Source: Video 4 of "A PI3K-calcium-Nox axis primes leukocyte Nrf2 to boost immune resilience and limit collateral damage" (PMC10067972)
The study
The authors use living Drosophila embryos to ask what the transcription factor Nrf2, which controls genes involved in redox balance, does in macrophages. They lower Nrf2 in macrophages by RNAi using the srp-Gal4 driver, and make epithelial wounds with a laser.

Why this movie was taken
It is a zoomed view, related to Video 2, of macrophages near a laser-induced epithelial wound in stage 15 embryos. Upper row: control (Ctrl). Lower row: srp>Nrf2RNAi. Left panels: nuclei alone in grey; right panels: merge, with macrophages green (srp>GFP) and their nuclei red (srp-H2A::mCherry). In Video 2 the epithelium is also green (E-cadherin-GFP). A white asterisk marks the wound. Each frame is a maximum projection, after a 3D Gaussian blur, of 15 planes 1 µm apart. The printed clock runs from 00:00:00 to 02:00:52, read here as hours:minutes:seconds (about 2 min per frame); the delay after wounding is not stated. Scale bars 10 µm.

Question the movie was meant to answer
How do macrophages and their nuclei look and behave around a wound over time, and is this the same or different in the two genotypes?

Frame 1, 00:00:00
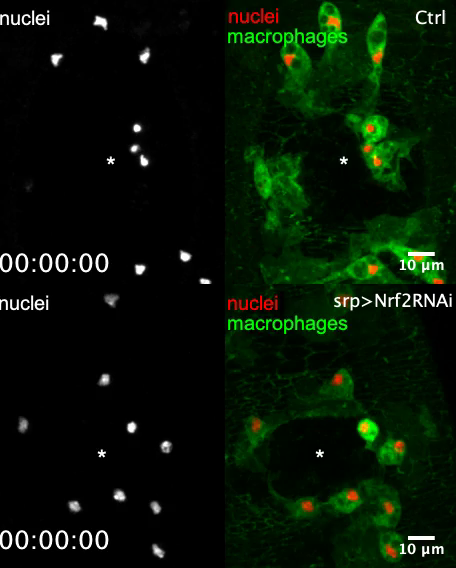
Drosophila macrophages (haemocytes) patrol beneath the embryonic epidermis, engulfing apoptotic cells and debris. A laser wound kills epithelial cells, and work in other embryos shows that wound cues such as hydrogen peroxide help draw macrophages in (PMC3629559), while the surrounding epithelium closes the hole. Macrophages at the wound meet oxidants both from the damaged tissue and from their own phagocytosis. Nrf2 normally switches on antioxidant and detoxifying genes, so the experiment asks whether macrophages lacking much of it still move, eat and keep healthy nuclei.

Both wounds are open and both already have macrophages at the margin, but only two or three nuclei lie within 20 µm of either centre; these could be early arrivals or cells that were there when the laser hit. Control macrophages at the margin spread broad, thin lamellae, and several contain dark, round vacuoles, probably phagosomes. Three small, compact H2A::mCherry nuclei crowd together beside the wound; one could be an engulfed nucleus, but a projection cannot settle that. Nrf2-RNAi macrophages nearly encircle their wound, and several look rounder and less spread. Some of their nuclei appear mottled, although labelling and depth could contribute. The fine network around the wound is probably E-cadherin at epithelial junctions. With one embryo per genotype and differently placed cells, these contrasts are only a starting point.

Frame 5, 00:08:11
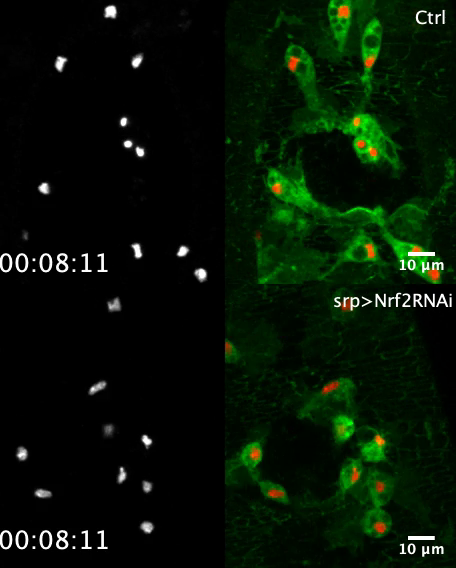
Macrophages keep reshaping at the wound edge in both genotypes, so lowering Nrf2 has not abolished motility here. The control macrophage on one flank gathers its ragged lamella into a long protrusion along the margin, meeting protrusions from cells on the next side, probably by actin-driven extension. Its vacuolated neighbours stay polarised, and the three compact nuclei remain distinct as the surrounding GFP-filled mass tightens.

Nrf2-RNAi macrophages shift around the margin, one moving a cell length or more, as the dark wound area becomes narrower and rounder. Several nuclei stretch or pinch, which migration or pressure from vacuoles could explain. One macrophage throws out a thin, curved membrane that rings a dark space, suggesting a phagocytic cup or a large vacuole, with its own nucleus pushed to the cell edge. Beside it, the brightest cell starts to move along the margin while its H2A::mCherry signal dims and its cytoplasm becomes patchy. Its nucleus fades evenly and stays in one piece, which fits a change in depth better than breakdown.

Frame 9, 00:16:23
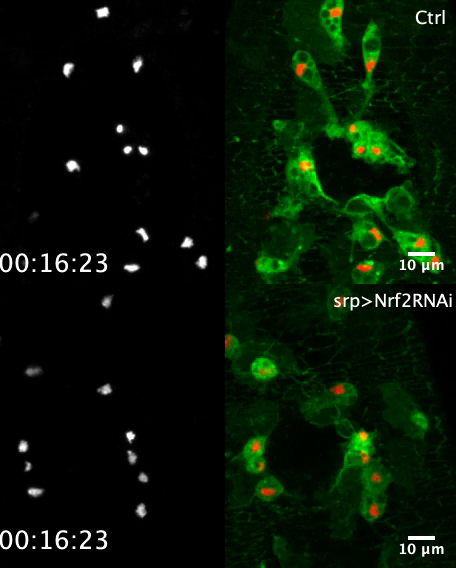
Control macrophages are working along the wound edge rather than settling. The flank cell carries its nucleus several micrometres along the margin, and its long protrusion thins to a taut strand behind the body, suggesting that the rear is contracting while the tip stays attached. On the adjoining margin, the arched lamellae curl into two ring-like cups, probably phagocytic or macropinocytic, though uptake is not shown. A further vacuolated macrophage arrives from outside, and the three compact nuclei persist.

In the Nrf2-RNAi embryo, the macrophage with the thin curved membrane seems to be completing an uptake: the membrane first gapes as an open hook, then closes into a ring by 16:23. Meanwhile its body contracts into short spikes, its GFP brightens and its single nucleus becomes lobed and smaller. The brightest macrophage passes over a neighbour and leaves the wound, travelling 30 to 40 µm in about eight minutes with its nucleus visible again. The macrophages left on that flank bunch together. On the opposite side, a small third nucleus appears between two macrophages and soon has a rounded GFP outline of its own, so it is probably a late arrival.

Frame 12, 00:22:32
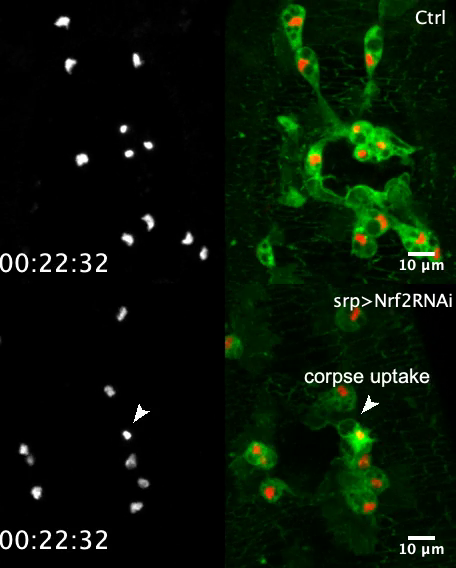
The Nrf2-RNAi macrophages can still take up corpses: the authors mark uptake at the wound edge, where a GFP-bright macrophage with short spikes holds the newly closed membrane ring. This favours a young phagosome, with cargo probably unlabelled because the lumen is dark. The compact, bright H2A::mCherry nucleus beside it is the eater's own, since it can be followed continuously from the start of the movie; it has shrunk from about 16 to 10.5 µm² while the cytoplasm has grown clearly brighter in GFP. The cell is therefore condensing as it eats, which may be contraction or an early sign of distress. Across the wound, the small third nucleus and its neighbour overlap briefly, probably two cells passing. The roaming macrophage leaves the field.

Control macrophages keep converging. One moves its nucleus about 10 µm towards the wound, trailing a large vacuole, and joins a neighbour whose nucleus is bent into a crescent around another vacuole. Vacuole pressure therefore deforms nuclei even with normal Nrf2. Another macrophage travels about 15 µm to meet the back of a vacuolated cell.

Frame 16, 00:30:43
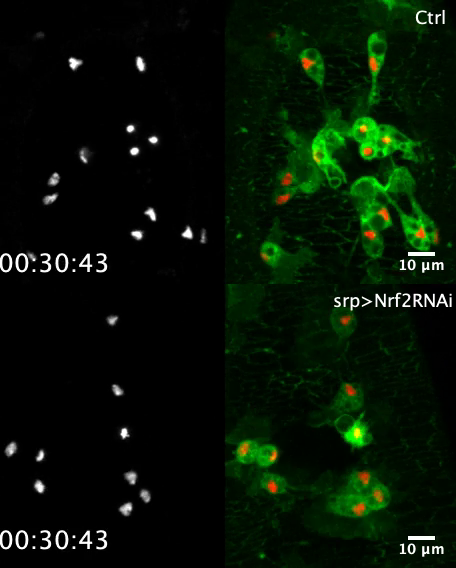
The control macrophage on the flank is letting go of the far margin and contracting. It had bridged to its neighbours by thin, looped membranes. Its nucleus first stretches along the margin, then in the last two minutes the bridge parts, the body curls around vacuole-like spaces and H2A::mCherry drops sharply, leaving a dark centre. A vacuole may be flattening the nucleus, but movement in depth or early nuclear damage is possible. Behind this cell, two nuclei appear where lamellae already lay, probably macrophages arriving from deeper tissue, while another macrophage's long strand to the wound thins away.

In the Nrf2-RNAi embryo, the small nucleus and its partner separate to about 10 µm, each in its own rounded cell, confirming that they are two macrophages. The corpse-eater keeps its dark-lumened ring and compact, now irregular nucleus, so digestion is not evident. Its former neighbours slide several micrometres away and bunch together over a broad lamella, so they remain motile.

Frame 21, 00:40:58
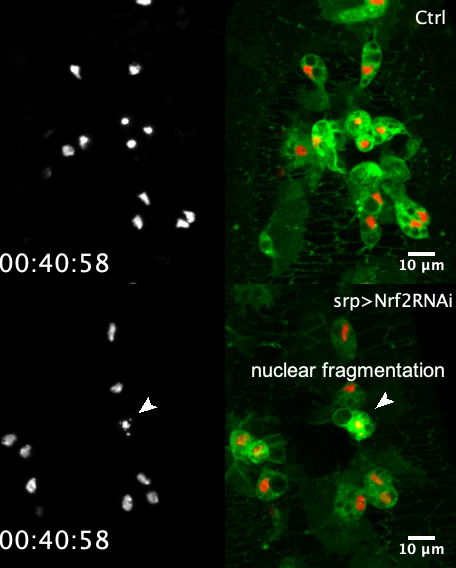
The Nrf2-RNAi corpse-eater now appears to be dying, and the authors mark its nuclear fragmentation. Its compact chromatin first sheds one speck, then over the last two minutes scatters into several H2A::mCherry fragments around a bright core. The cell withdraws its spikes and rounds up, still attached to its dark-lumened ring. Because this chromatin was the cell's only nucleus from the start, the fragments are almost certainly its own and the earlier compaction probably preceded death. Caspase-driven apoptosis after poorly buffered oxidative stress would fit, but neither is measured here. Nearby Nrf2-RNAi macrophages keep intact nuclei and extend processes, so any failure is cell by cell.

The control flank macrophage regains a compact, bright nucleus, arguing against the early damage I considered. One newcomer carries its nucleus about 10 µm towards it while the other fades, probably into deeper tissue. Behind them, an outlying vacuolated macrophage fans a broad lamella towards the wound. The three small control nuclei stay whole, so compactness alone does not predict fragmentation.

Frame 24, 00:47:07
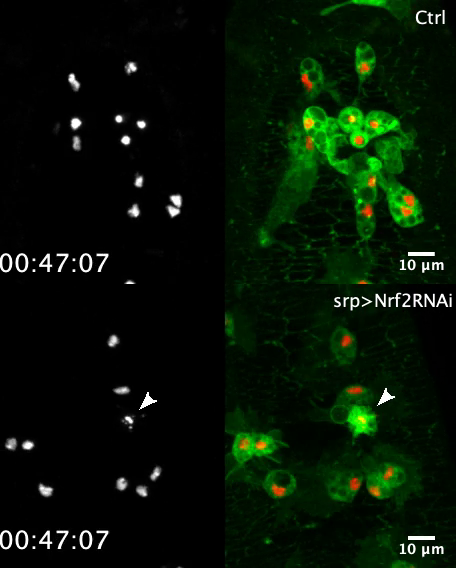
The fragmenting Nrf2-RNAi macrophage is still active: its chromatin stays broken into specks around a dimmer core, one lying farther out, while the rounded body becomes ragged with short projections. These could be apoptotic blebs, driven by actomyosin contraction, or renewed filopodia. Its strong GFP suggests that the membrane has not ruptured, so apoptosis fits better than lysis. The dark-lumened ring stays beside it, and no neighbour visibly engulfs the dying cell. Across the wound, an Nrf2-RNAi macrophage carries one large vacuole that presses its intact nucleus against the cell edge, so deformation is not fragmentation.

Control macrophages rebuild their contacts. The flank cell extends its protrusion back to the adjoining margin, replacing the bridge it lost. The newcomer brings its nucleus beside this cell. The outlying vacuolated macrophage's sheet now reaches all the way to the newcomer, so the two are linked over 30 to 40 µm while its small rounded body stays at the far end. All three small nuclei stay whole.

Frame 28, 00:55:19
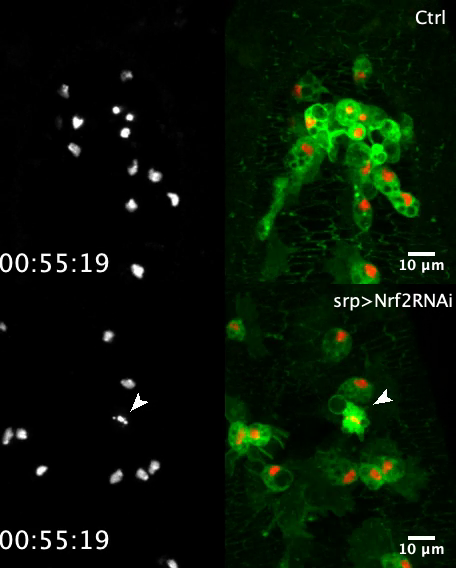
The dying Nrf2-RNAi macrophage is stalled rather than being cleared. Its H2A::mCherry fragments persist and fall into a short row, while its GFP-bright body stays ragged beside the dark-lumened ring. Eight minutes without collapse or GFP loss argues against lysis. The neighbour abutting it shows no sign of engulfing it, and that neighbour's flattened nucleus rounds up. Around it, other Nrf2-RNAi macrophages look viable: the vacuolated one swings its intact nucleus to the opposite side of its vacuole, the paired cells hold out long filopodia, and broad lamellae spread nearby. Yet they stay around the margin, with only about four nuclei within 25 µm of the wound centre, as at the start.

Control macrophages keep advancing and now fill the wound space, with about nine nuclei within 25 µm of its centre against three at the start. The two nuclei crowded in one vacuolated mass part to about 11 µm as the mass lengthens into a file, the leading one moving towards the wound, so these are probably two macrophages in contact. The newcomer gathers into a vacuolated body, while the outlying macrophage behind it draws its sheet into a thick strand. Lamellae at the margin fold into rings, probably macropinocytic or phagocytic cups, and the three small nuclei stay whole.

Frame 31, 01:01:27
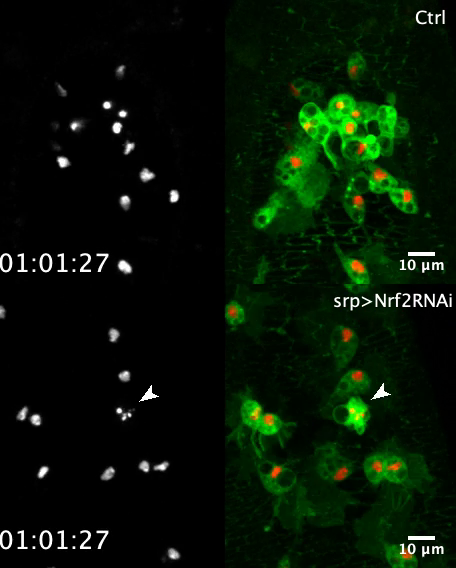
The fragmenting Nrf2-RNAi macrophage is breaking down further: the row of H2A::mCherry pieces first clusters, then scatters into a loose ring of separate bright bodies, with faint specks beyond. Its cortex bulges into lobes but stays GFP-bright, which fits apoptotic blebbing better than lysis or renewed crawling. The dark-lumened ring now sits snugly against it, undigested as far as this shows. The abutting neighbour extends along the ring without engulfing either. Other Nrf2-RNAi cells remain active: the filopodia-bearing pair travels about 8 µm together, and the vacuolated cell's nucleus is squeezed between two vacuoles. Another nucleus stretches into a dumbbell without scattering.

Control macrophages keep reorganising. The crescent-nucleus macrophage, next to the file, stretches its nucleus and carries it about 6 µm into the wound-edge group, pulling away from the vacuolated cell behind it. The newcomer spreads a broad new lamella, while the outlying macrophage shortens its strand into a rounded, vacuolated end close by. The flank cell's nucleus dims and blurs among vacuoles; depth could explain this, as before.

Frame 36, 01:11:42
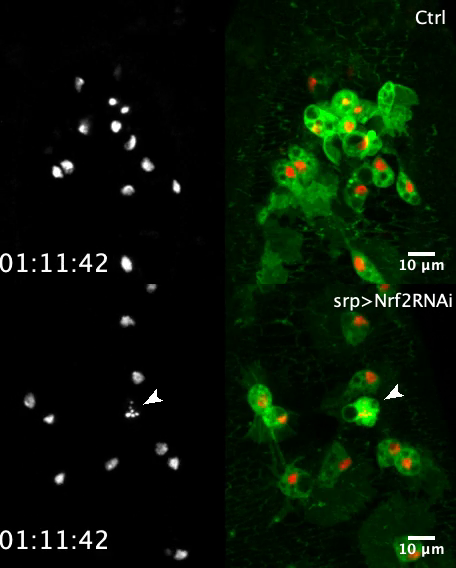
The dying Nrf2-RNAi macrophage remains intact and uncleared. Its H2A::mCherry pieces keep rearranging without rejoining into a nucleus, while the GFP-bright body alternates between spikes and rounded lobes. Persistent blebbing in an apoptotic cell is the likeliest reading; the attached ring shows no clear digestion, and no neighbour is seen engulfing either. By contrast, the dumbbell-shaped nucleus becomes compact again, confirming reversible squeezing. The filopodia-bearing pair lengthens, its nuclei separating from about 5 to 10 µm; one cell briefly forms a stout bridge to the vacuolated macrophage, which thins into fine strands. Another macrophage spreads a broad, disc-like lamella, so motility persists.

In the control, a faint nucleus brightens beside the newcomer's until both are equally sharp, probably a macrophage rising from deeper tissue. At the wound, another nucleus bends around a large vacuole yet stays whole, as do the three small ones. Control lamellae also fan out and become ragged, consistent with continued actin remodelling.

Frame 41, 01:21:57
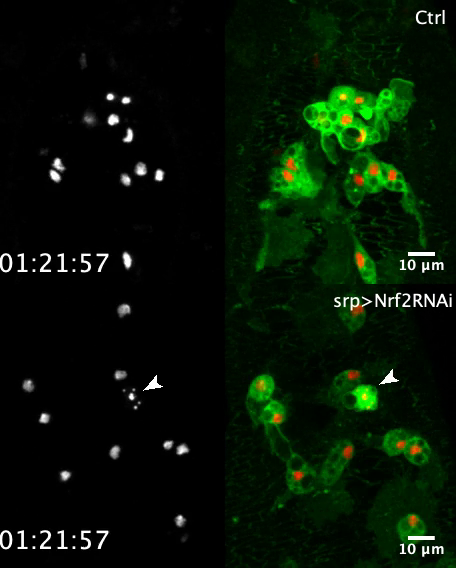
The dying Nrf2-RNAi macrophage stays fragmented. Its H2A::mCherry pieces bunch, then separate into a bright core with scattered specks, while the GFP-bright body loses most of its spikes for now. More than 40 minutes of fragmentation without GFP loss still favours apoptosis over lysis. The neighbour leans in along the dark-lumened ring, its intact nucleus going from about 12.5 to 10 µm from the fragmented chromatin, but no cup encloses the body. The filopodia-bearing pair separates further, to about 14 µm, and the upper cell loses its spikes. The disc-like macrophage hardly changes place: its nucleus moves about 5 µm with the shifting tissue, and less than that relative to its neighbours, so it is spreading rather than closing on the wound.

Control macrophages consolidate. One moves about 7 µm to join two others, and a long strand now trails from it; a detached patch appeared first, so the strand may belong to another cell. The ragged lamella gathers into a thicker, brighter front, suggesting retraction. The crescent nucleus curves further around its vacuole without breaking. An outlying nucleus stretches and fades as it moves away from the group, probably deeper.

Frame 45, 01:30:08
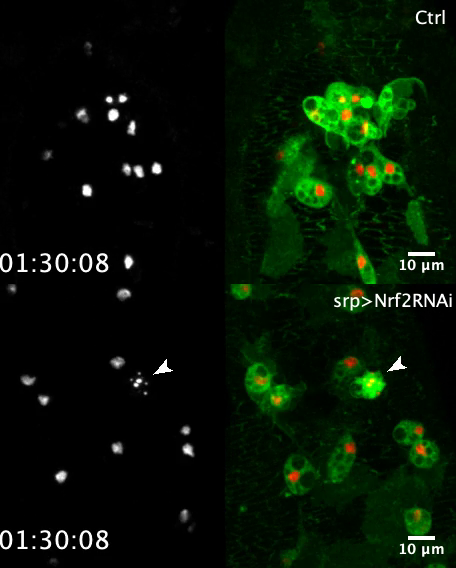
The dying Nrf2-RNAi macrophage is still not a quiet corpse: it puts out short spikes again and its H2A::mCherry fragments spread into a loose cluster. Strong GFP after nearly 50 minutes still fits prolonged apoptosis without rupture. Its dark-lumened ring persists; GFP-filled protrusions and the neighbour's cytoplasm press over it and make it look smaller, but its outline can still be followed. The neighbour draws back slightly, its nucleus returning to about 12 µm from the fragments, which argues against clearance. Other Nrf2-RNAi macrophages enlarge vacuoles while keeping whole nuclei; the former filopodial pair closes up to about 9 µm as its link to the vacuolated cell thins away, and another macrophage enters the field.

In the control, two crowded macrophages part: one moves its nucleus about 13 µm, mostly early, and compacts into a vacuolated body, while the other fades, probably deeper. The nucleus that blurred within the wound group sharpens again, supporting a depth change, and the crescent nucleus straightens, so its bending is reversible.

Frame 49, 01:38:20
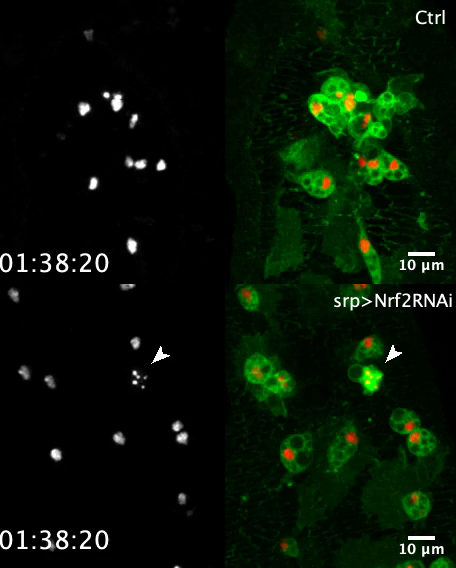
The dying Nrf2-RNAi macrophage remains uncleared, and its neighbour is leaving it. The neighbour's intact nucleus shifts round and away, to about 13 µm from the fragmented chromatin, and a gap opens between the two cells, exposing the dark-lumened ring against the dying one. The ring stays with the dying cell as the neighbour departs, so it is probably that cell's own persistent phagosome or vacuole. GFP retention and scattered H2A::mCherry bodies still favour unresolved apoptosis. Elsewhere, two vacuolated macrophages bring their intact nuclei together at their contact, from about 7 to 4.5 µm apart.

Control macrophages tighten around the wound: a larger nucleus steadily closes on the two smallest ones, all still whole. A large vacuole swells beneath this group, then is lost from view, perhaps by shrinkage or a depth change. One isolated lamella retracts from about 16 µm to a fleck, while the outlying newcomer's sheet gathers in and its nucleus fades, probably deeper. The spindle-shaped macrophage advances a few micrometres toward the group.

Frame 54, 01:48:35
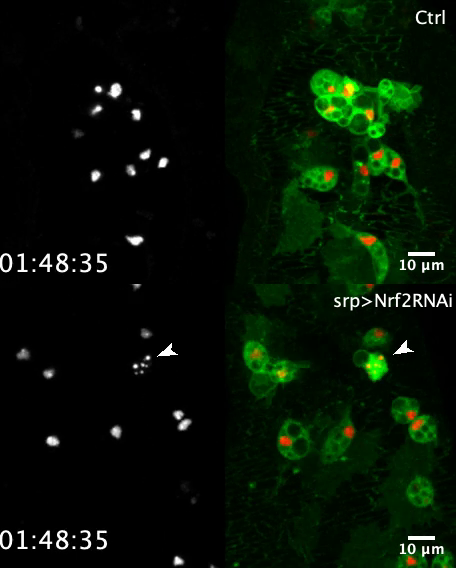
The dying Nrf2-RNAi macrophage has now stayed fragmented for over an hour without being cleared. Its H2A::mCherry pieces loosen into an arc towards the cell edge, while the GFP-bright body and dark-lumened ring persist, still favouring prolonged apoptosis over lysis. Its neighbour dims and remains apart from it, so it is probably not the eater. A second event deserves attention: another vacuolated Nrf2-RNAi macrophage loses most of its H2A::mCherry within about ten minutes, its main nuclear body fading over a vacuole-like space while a small, separate mCherry-positive spot in the same cell holds steady and GFP barely changes. Sinking of the whole cell should dim all three, so the nucleus may be tucking under vacuoles or truly losing chromatin signal; the spot could be a nuclear fragment or engulfed chromatin. One of the paired macrophages extends ruffled folds that become a thin loop about 10 µm wide, so membrane remodelling continues.

Control macrophages rearrange with nuclei intact. Two touching nuclei part from about 4 to 8 µm, and their neighbour draws out a long rear strand. The spindle-shaped cell spreads a broad side lamella as its nucleus flattens into a wedge. In the wound group, one nucleus is squeezed between swollen vacuoles. One of the three small nuclei no longer stands apart from the larger one, probably through overlap.

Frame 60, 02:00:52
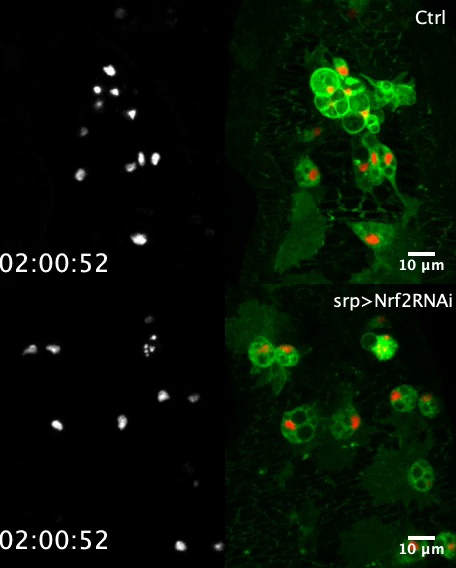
The Nrf2-RNAi corpse-eater ends the movie still fragmented, about 80 minutes after its chromatin broke up. One H2A::mCherry piece swings out to the base of the dark-lumened ring and returns, and the pieces never rejoin. The GFP-bright body stays lobed while its neighbour fades further, so prolonged apoptosis without clearance remains likeliest. The paired vacuolated macrophages swing their nuclei apart, then detach, widening nuclear spacing from about 4 to 12 µm; this resembles the contact repulsion known in embryonic macrophages (PMC4398973). Another pair draws closer as its looped folds collapse. The macrophage that lost its main nuclear signal keeps only the small mCherry spot.

In the control, the larger nucleus moves about 8 µm off the wound group, revealing the third small nucleus intact: overlap, not uptake. One macrophage of the group rounds into a bright-rimmed, GFP-filled body about 11 µm across, and a vacuole in the group reaches about 9 µm. The spindle-shaped cell advances, reverses and shortens over a broad lamella.

The genotypes now differ in two ways. Control macrophages have gathered: their eight nearest nuclei average about 13 µm from the wound centre, against 34 µm at the start, whereas the Nrf2-RNAi nuclei stay near 25 µm, having begun at 28. Clear nuclear fragmentation appears only in one Nrf2-RNAi cell: consistent with Nrf2 protection, but not proof.

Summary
Drosophila macrophages crawl to wounds on actin-rich lamellae, engulf debris into vacuoles, and must withstand oxidants from the damaged tissue and their own phagocytosis. Nrf2 normally switches on protective genes. At 00:00 a few macrophages of both genotypes already touch the wounds. Control cells then converge: by about 00:55 roughly nine nuclei lie within 25 µm of the wound centre, against three at the start, and until 02:00 they form a crowded, heavily vacuolated group whose nuclei bend and squeeze but stay whole. Nrf2-RNAi macrophages move, spread and carry vacuoles, but they stay around the margin and do not gather.

One Nrf2-RNAi macrophage closes a thin membrane into a dark-lumened ring by about 00:16, is marked for corpse uptake at 00:22, and meanwhile brightens in GFP as its own nucleus shrinks. Its H2A::mCherry signal scatters at about 00:40 and never rejoins, while its body keeps changing between spikes and lobes until 02:00. Prolonged apoptosis without rupture or clearance is the likeliest reading. Most other Nrf2-RNAi nuclei stay intact.

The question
The movie shows both likeness and difference. Macrophages of both genotypes remodel their membranes, become vacuolated and crawl (00:00, 00:30, 01:30, 02:00). Accumulation differs: after allowing for tissue drift, the eight nuclei nearest the wound centre average 34 µm away at 00:00 and 13 µm at 02:00 in the control, but 28 and 25 µm with Nrf2 RNAi. This agrees with the authors' description of Video 2, which shows wider views of what appear to be the same embryos, so it is not independent evidence. Clear nuclear fragmentation appears only with Nrf2 RNAi, in one cell: compact at 00:30, broken up by 00:40, and still in pieces at 00:55, 01:30 and 02:00. That chromatin can be followed back to the cell's only nucleus at 00:00, so an engulfed source is unlikely. Control nuclei flatten or curve around vacuoles without visibly fragmenting. This fits a protective role for Nrf2 after corpse uptake, but one cell in one embryo per genotype gives no frequency, and no oxidant, caspase or DNA-damage reporter is shown.

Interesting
1. The fragmented Nrf2-RNAi cell remains for about 80 minutes without visible engulfment, even with a neighbour beside it. Knockdown might impair corpse recognition or uptake, or the cell may not be fully apoptotic. Persistence is clear; the cause is uncertain. Combine a caspase reporter and Annexin V, and mix knockdown with normal macrophages to see which clear such cells.

2. Nrf2-RNAi macrophages crawl and one takes up a corpse, yet they do not gather. In other embryos, macrophages that never ate a corpse also fail to accumulate at wounds but still engulf debris nearby (PMC4912690), so wound sensing and eating can be separated. Nrf2 might affect sensing, adhesion or contact repulsion; wound geometry or cell supply could also contribute. The difference here is clear, its cause is not. Track cells in many size-matched wounds with a hydrogen peroxide reporter.

3. Vacuoles deform nuclei reversibly in both genotypes; control vacuoles reach about 9 µm. Whether this strains the nucleus is a guess. One vacuolated Nrf2-RNAi macrophage also loses its main nuclear signal by about 01:50 while a small mCherry spot and its GFP persist, which a simple sinking of the cell would not explain; a nucleus hidden under vacuoles or a second failing nucleus might. Image full stacks with lamin, nuclear-leak and DNA-damage reporters, and block vacuole growth.

